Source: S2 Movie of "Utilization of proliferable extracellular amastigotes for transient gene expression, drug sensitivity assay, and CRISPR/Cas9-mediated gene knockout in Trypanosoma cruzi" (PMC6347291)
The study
T. cruzi, the parasite that causes Chagas' disease, has a rounded, flagella-less amastigote form that normally replicates inside mammalian cells, and a motile, flagellated trypomastigote form. The authors obtain amastigotes outside host cells (Tulahuen strain), keep them in host-free culture, and test whether they can be manipulated directly, for example by electroporation with plasmids.

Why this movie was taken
It follows up the transfection test. Amastigotes were electroporated with a plasmid carrying the red fluorescent protein mDsRed and a blasticidin-resistance gene, kept in blasticidin in host-free medium, then added to mouse 3T3 fibroblasts. The text refers to this movie for about 4 days after infection. Single panel, wide-field fluorescence, mDsRed channel only: red marks parasites expressing the plasmid. Host cells and parasites without mDsRed are not labelled. A companion movie (S1) is the bright-field version. Frame interval, objective and scale are not stated, and no clock or scale bar is visible in the frames supplied.

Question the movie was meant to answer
After transfection, drug selection and addition to host cells, what do the mDsRed-expressing parasites look like and how do they behave?

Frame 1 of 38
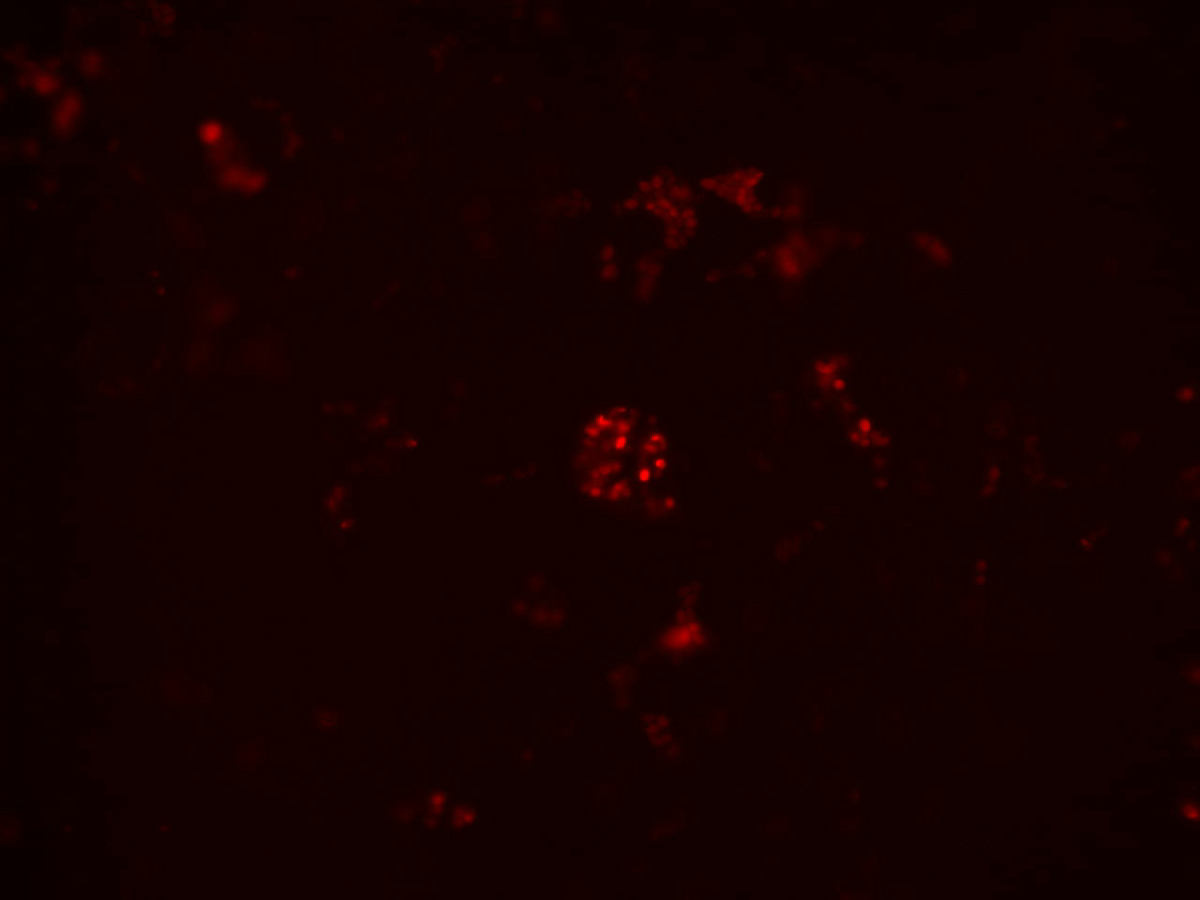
*Trypanosoma cruzi* parasites carrying the mDsRed plasmid lie here among mouse fibroblasts, which are unlabelled and so unseen. From other work, an amastigote that enters a cell escapes its vacuole, divides by binary fission in the cytosol and fills the host. After about 4 to 7 days its progeny turn into flagellated trypomastigotes and the host bursts (PMC7112235). The experiment asks whether amastigotes electroporated and drug-selected outside cells can still run this programme while expressing the plasmid.

About four days after infection, many parasites express mDsRed, and most sit in groups rather than alone. In the upper clusters, small rounded bodies of similar size pack into angular patches, as expected of amastigotes moulded by the cytoplasm of a spread fibroblast. The central group instead has a rounded outline, with brighter parasites set apart by dark gaps, some dot-like and some elongated. The bright-field companion shows a rounded host at this place, packed from edge to edge with small bodies, and a smaller rounded bulge touching its lower right. Many of the gaps therefore probably hold parasites with little or no mDsRed rather than free space. Parasites differ in brightness even within this group, probably through unequal plasmid copy number or expression, although focal depth contributes. No flagella can be resolved, and one frame cannot show whether the elongated forms are motile, dividing or differentiating.

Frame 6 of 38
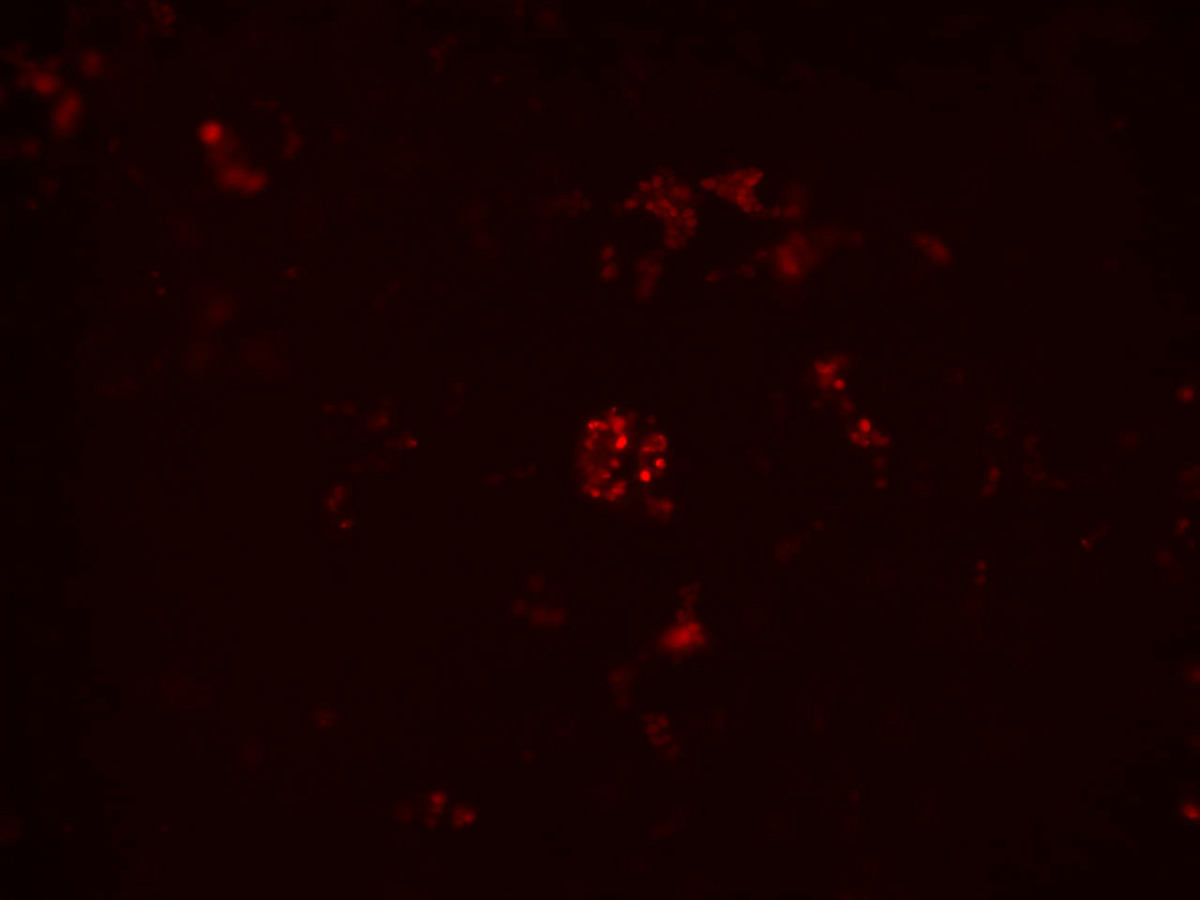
The parasites in the central group are moving while those in the other clusters hold still, so the motion is local and not stage drift. Within this group the elongated bodies along the upper and lower left margins shift and change outline from frame to frame. In the bulge at the lower right edge, one parasite loses its sharp bright spot and blurs, probably by tilting or moving out of focus. Three compact bright bodies barely move, which argues against the whole host rotating or its contents being stirred together.

The likeliest reading is a mixed population: flagellated or differentiating parasites wriggling among still-rounded amastigotes. Amastigotes do beat a short flagellum inside host cells, at roughly 0.7 Hz, but it does not make them swim (PMC10128032). The group keeps its rounded outline, consistent with a host membrane still penning them in. No flagella are resolved, and movement inside a dying host could contribute. The quiet, packed clusters fit amastigotes at an earlier stage, suggesting the hosts are not synchronised. I see no clear division or escape.

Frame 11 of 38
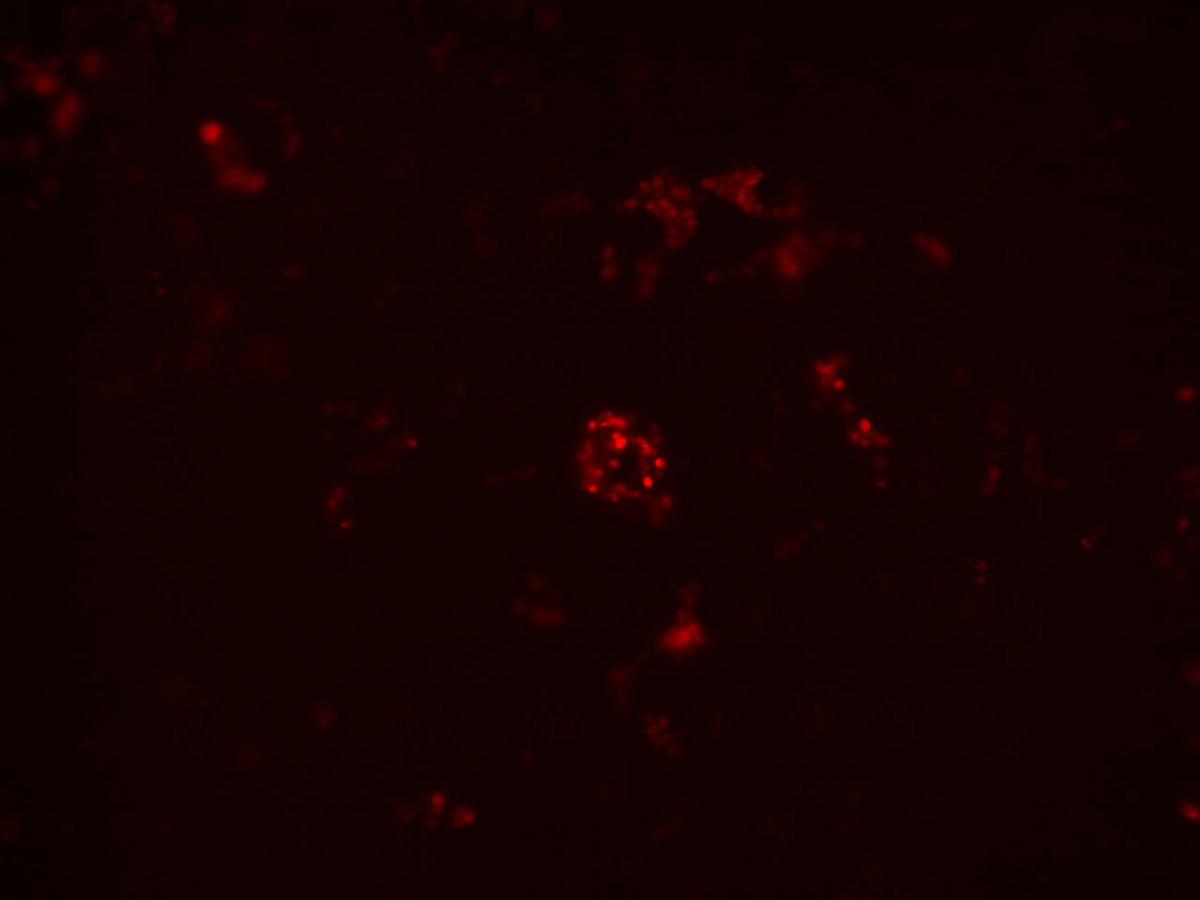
The parasites in the central group keep rearranging inside an almost unchanged outline, so individual bodies are moving while something, probably the host membrane, still confines them. On the right, a hook-shaped profile gives way to a slanting elongated one whose inner end now points toward the upper compact body. A stretched profile lies along the upper margin, and at the lower margin a thin one has begun to extend toward the bulge at the lower right. Bending, turning parasites would produce this, as expected if some have lengthened their flagellum on the way to trypomastigotes. Parasites passing through the focal plane could look similar, so I cannot follow each one with certainty.

Two compact bright bodies stay put, but the third, at the lower right, shifts by about half its width toward the lower margin, nearly all of it in the last two or three frames. Neighbours probably pushed it, since an amastigote need not swim to be displaced. The extra bright lobe beside the upper compact body may be an overlapping neighbour, so I would not call it division. The packed clusters elsewhere remain still, and no parasite clearly escapes.

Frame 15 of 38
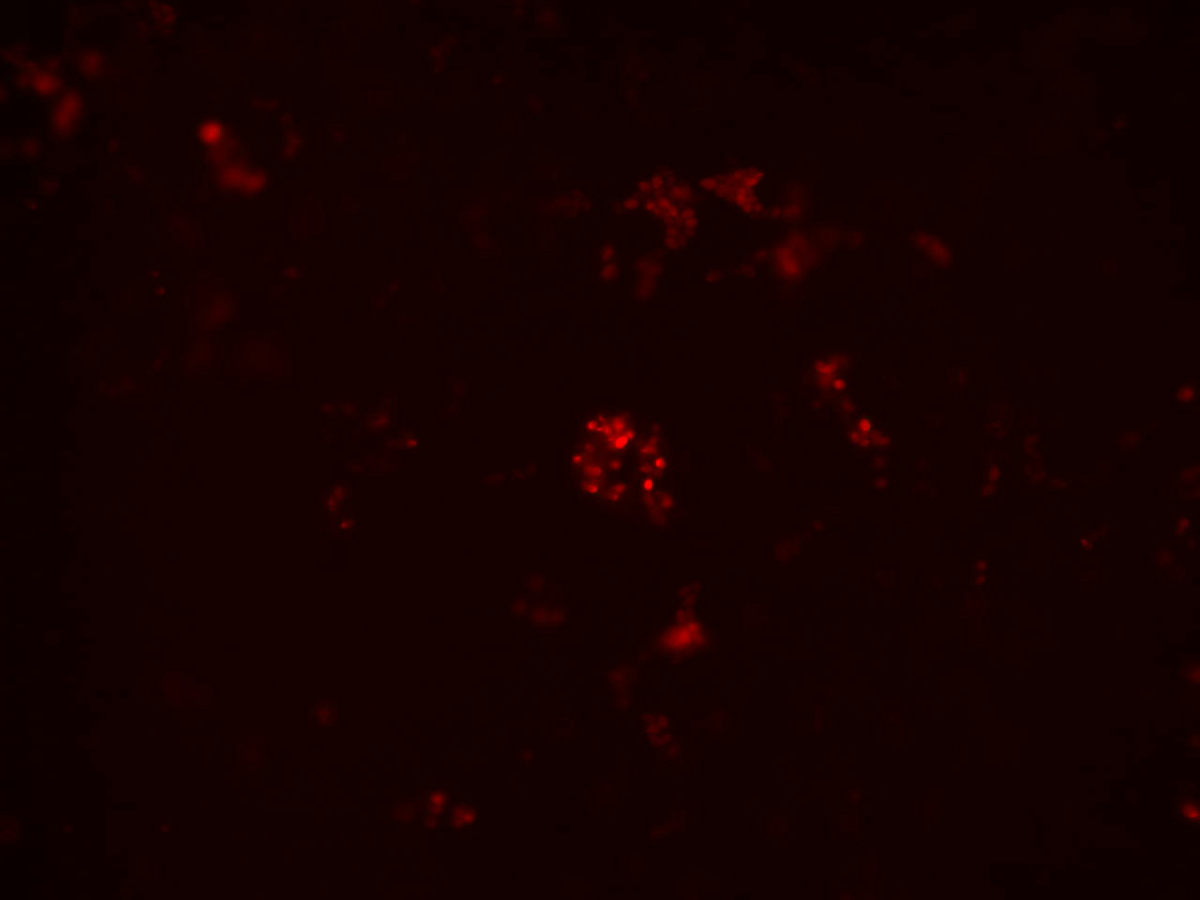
The motile parasites in the central group travel as well as turn, while several compact bodies hold position among them. Along the lower margin, a stretched parasite slides away over a few frames to the junction with the bulge at the lower right, leaving a gap behind it. If this is one individual, the bulge is probably continuous with the host cell, although overlap in depth could look the same. On the right, the slanting profile swings its inner end across to the upper compact body, shortens against it and leaves only blurred patches where it lay. The stretched profiles at the upper margin give way to a tighter knot of bodies.

At the left margin a diffuse patch gives way to a sharp bright dot, as expected if an elongated parasite turned end-on or came into focus. A dot in a single frame is therefore weak evidence for an amastigote; staying compact and in place is better evidence. The lobe beside the upper compact body is now on the side reached by the slanting parasite, which favours a passing neighbour over division.

The outline still holds overall, with no clear escape, and the packed clusters elsewhere remain quiet.

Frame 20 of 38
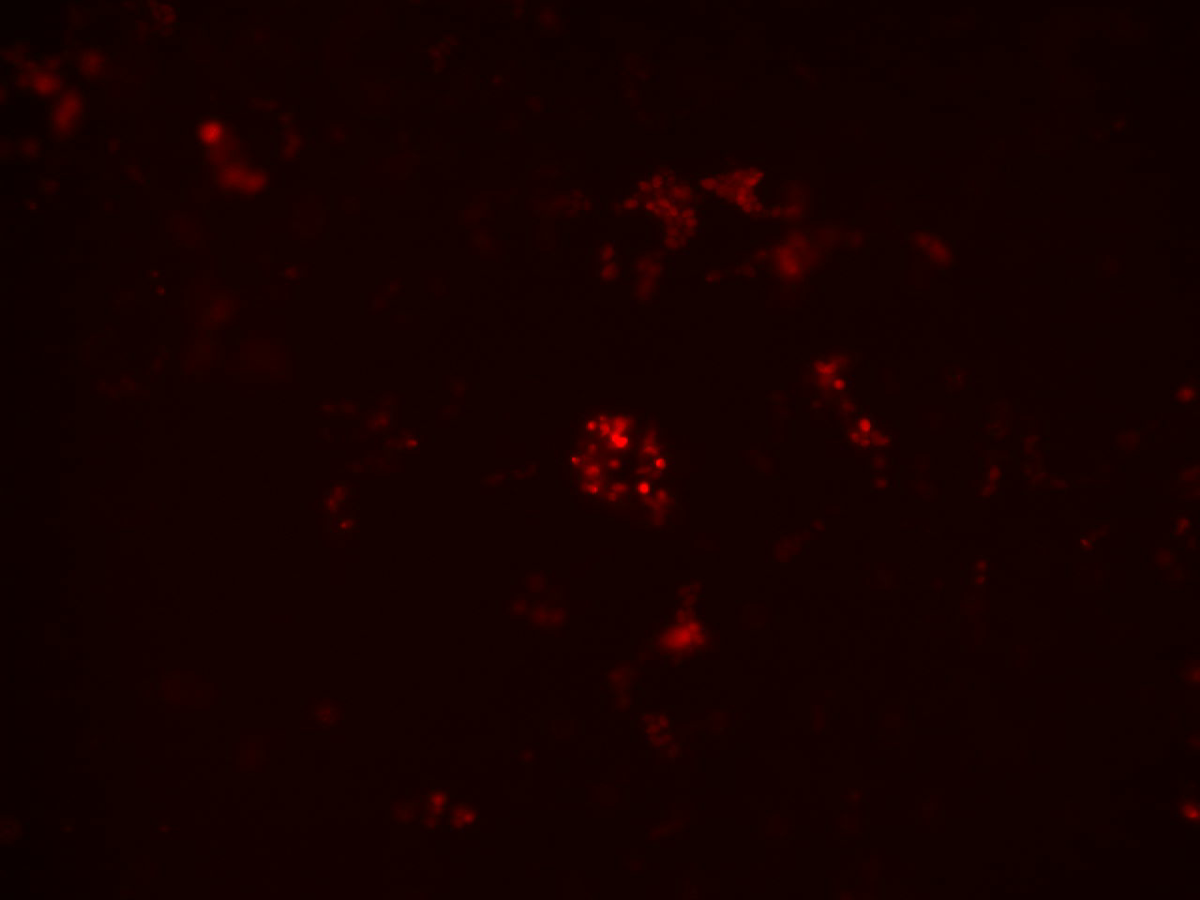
The central group goes on rearranging more by turning and bending in place than by travelling, as expected of parasites with little free space inside a shared boundary. At the lower right corner, a rounded profile gives way to a branched, blurred one that probably combines two or more overlapping parasites. On the right, a faint streak now extends upward from the blurred patches.

The lower right compact body creeps toward the lower margin, by about half its width, and changes from oval to round. Passive pushing and tilting of an amastigote would explain this, but so would a short parasite turning end-on, so its stage is uncertain. The right-hand compact body and a dimmer central one keep their places, so the whole group is not being stirred.

The upper compact body becomes two-lobed, with the lobe now at its upper left. Its repeated change of side still favours overlapping neighbours over division. The outline holds, no parasite clearly escapes, and the other clusters stay quiet.

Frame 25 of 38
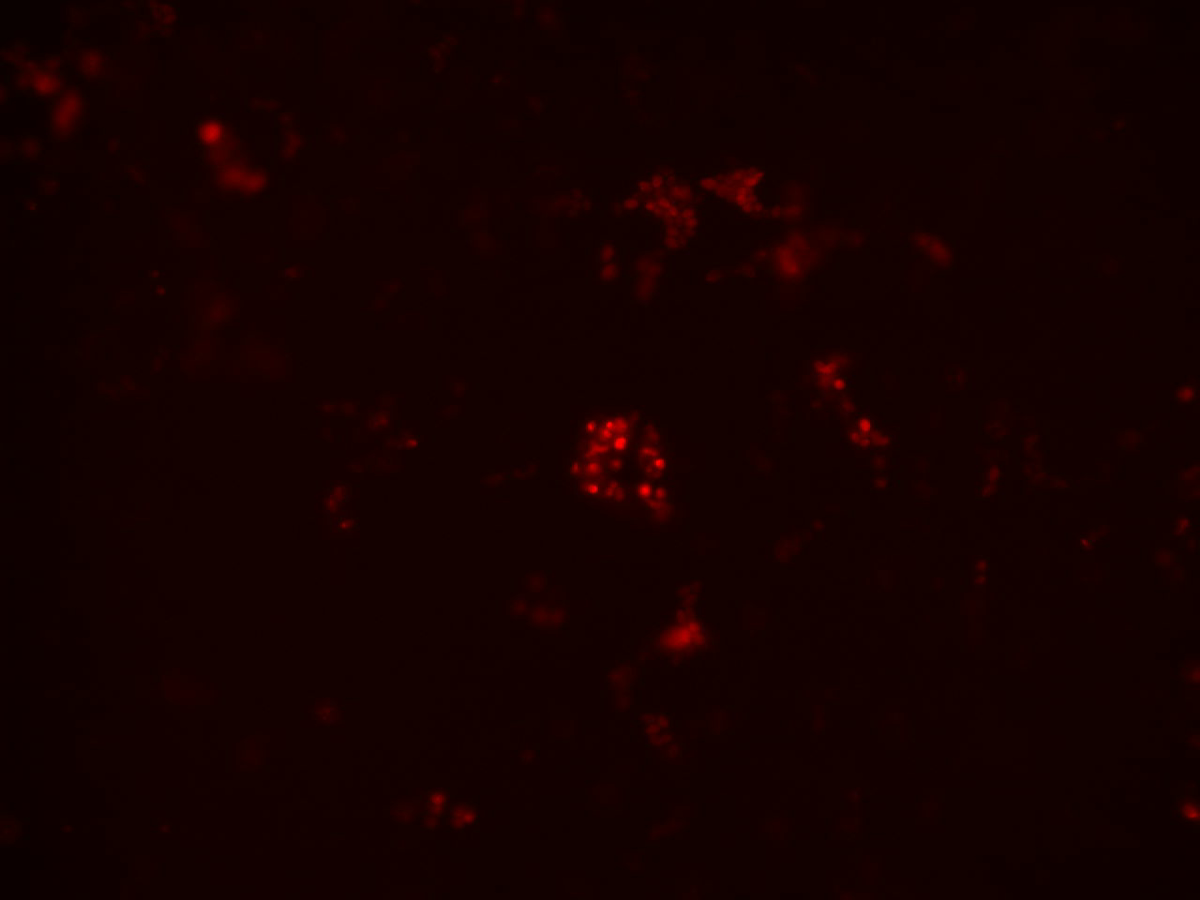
The parasites in the central group keep turning and sliding past one another, and this reshuffling separates some overlaps. The branched profile at the lower right corner resolves into a round body and a diffuse, stretched one, supporting the earlier reading of several parasites. The upper compact body loses its lobe and is round again, which further weakens the case for division.

The motile parasites also change posture: a stretched profile appears inside the left side, the lower-margin profile becomes two upright bodies, and the streaked profile on the right breaks into an arc and a faint patch. Wriggling, flagellated parasites remain the likeliest cause, although focus contributes. The lower right compact body shifts only slightly further toward the lower margin, which suggests jostling by neighbours more than swimming.

A dark area right of the central body stays free of mDsRed-expressing parasites. In the bright-field companion, a smooth oval there stays still while bodies move all around it, so it is probably the host nucleus, although a vacuole is possible. Just below the oval, moving bodies lie where there is almost no mDsRed, so part of the dark area probably holds parasites that do not visibly express the plasmid. A faint streak now projects at the upper margin, but no parasite detaches, and the other clusters remain quiet.

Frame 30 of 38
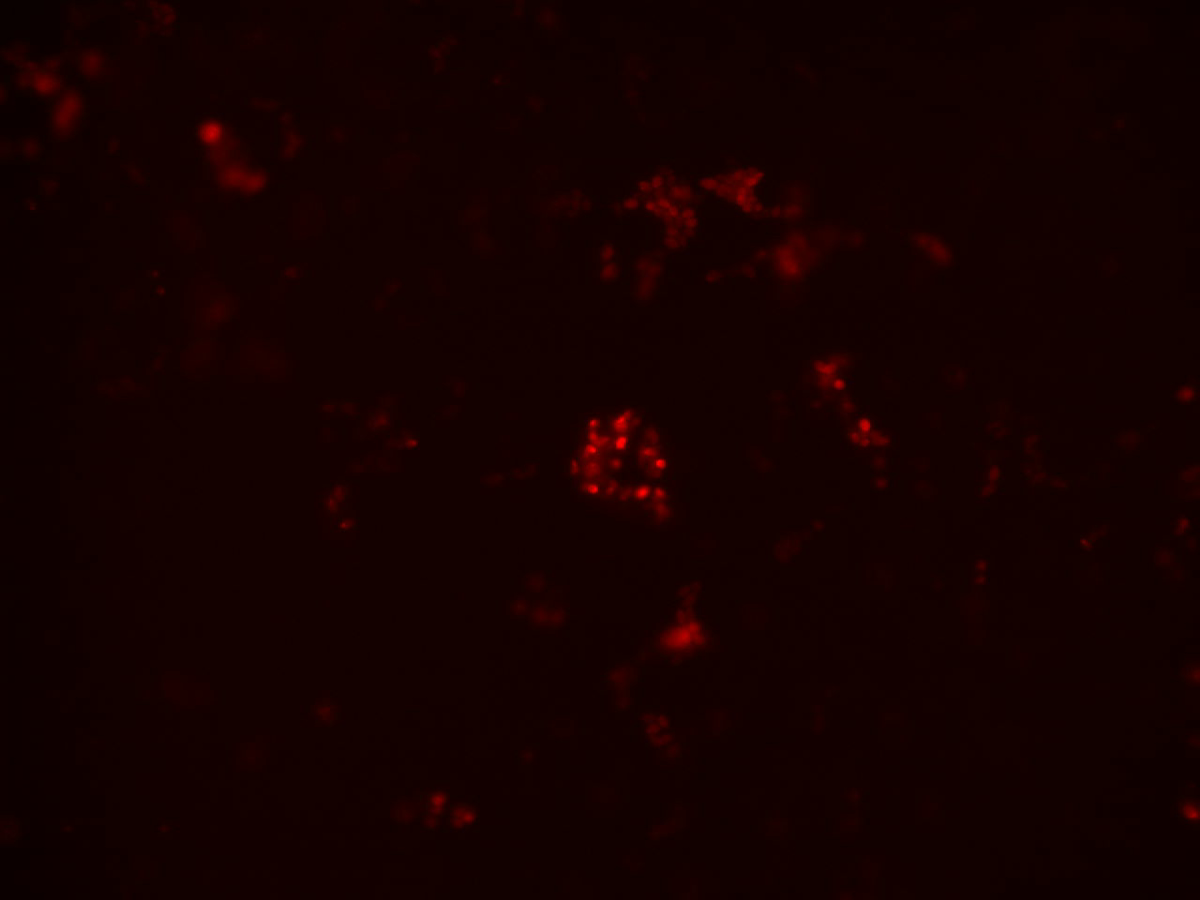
The parasites along the upper side of the central group are rearranging most, while the compact ones still hold station, so motile and stationary forms continue to share one host. The knot of rounded profiles at the upper left opens into a chain along that margin. The stretched profile inside the left side shortens to a sharp spot, which becomes the lowest link of that chain, as expected of an elongated parasite tipping toward end-on. The faint streak at the top gives way to a brighter, slanting body, probably a parasite swinging into focus rather than leaving.

At the lower right corner, the diffuse parasite turns more upright, then looks shorter, without detaching. This suggests pivoting in a confined space, although tilting contributes. Along the lower margin, one of the two upright bodies slides toward the lower right compact body. That compact body becomes oval and shifts slightly toward the margin; jostling or tilting still explains it better than division, as no constriction appears.

The dark area beside the central body stays free of mDsRed-expressing parasites despite nearby movement, which modestly supports an obstacle such as the host nucleus. The other clusters remain quiet.

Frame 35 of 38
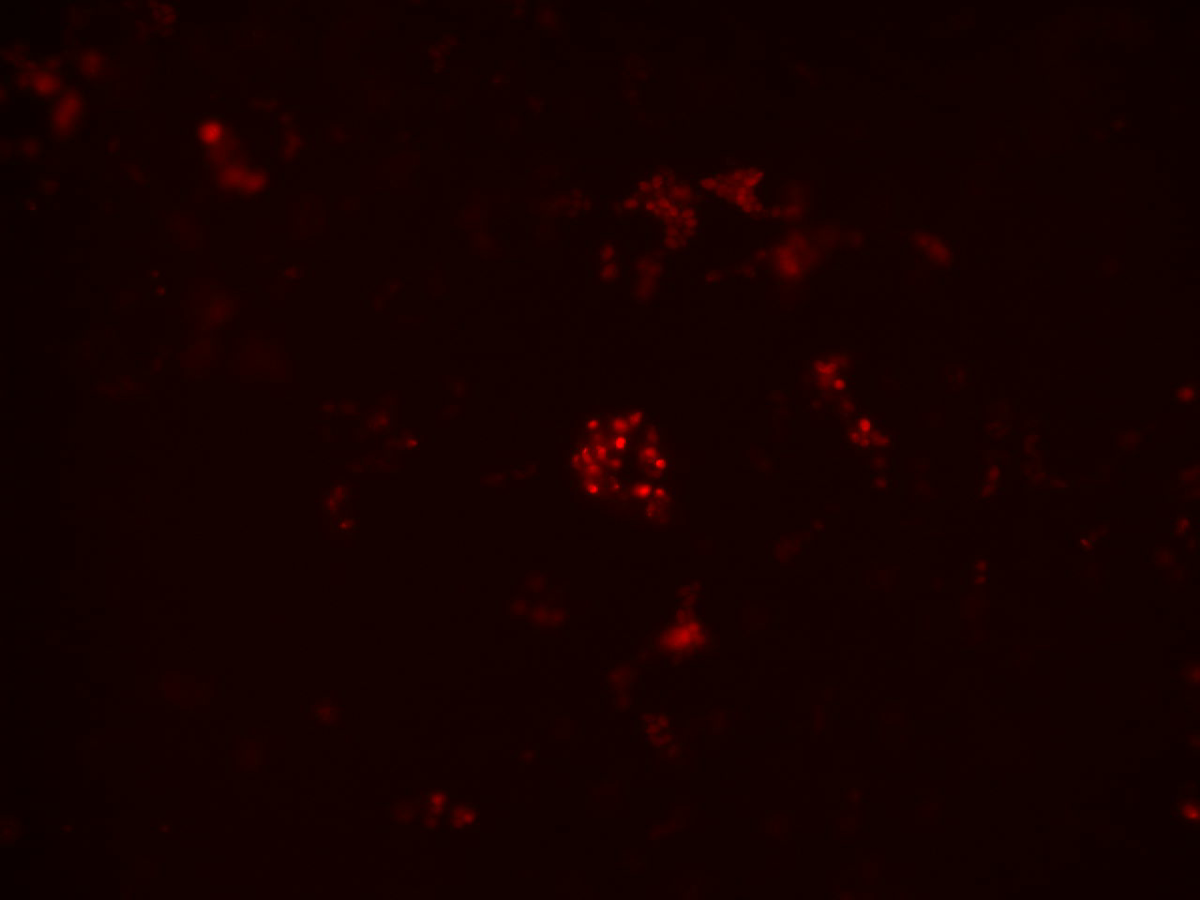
The motile parasites along the left side of the central group are now the most active, while the compact ones among them hold their places. The chain along the upper left margin breaks up: its top body stays, and those below give way to several upright, stretched profiles packed side by side. Wriggling parasites sliding past one another in a tight space would produce this, though some may only have tilted into focus.

At the top, the slanting body separates from the rounder one beside it, so these were probably overlapping neighbours, not a dividing pair. The diffuse body at the lower right corner spreads into a broader, patchy profile but stays beside the group, again more like pivoting than escape. The compact body next to it lengthens without pinching, because the neighbour sliding along the lower margin reaches it and overlaps it.

The dark area remains free of mDsRed-expressing parasites, still consistent with a host nucleus. The other clusters stay quiet, so the hosts still appear to be at different stages.

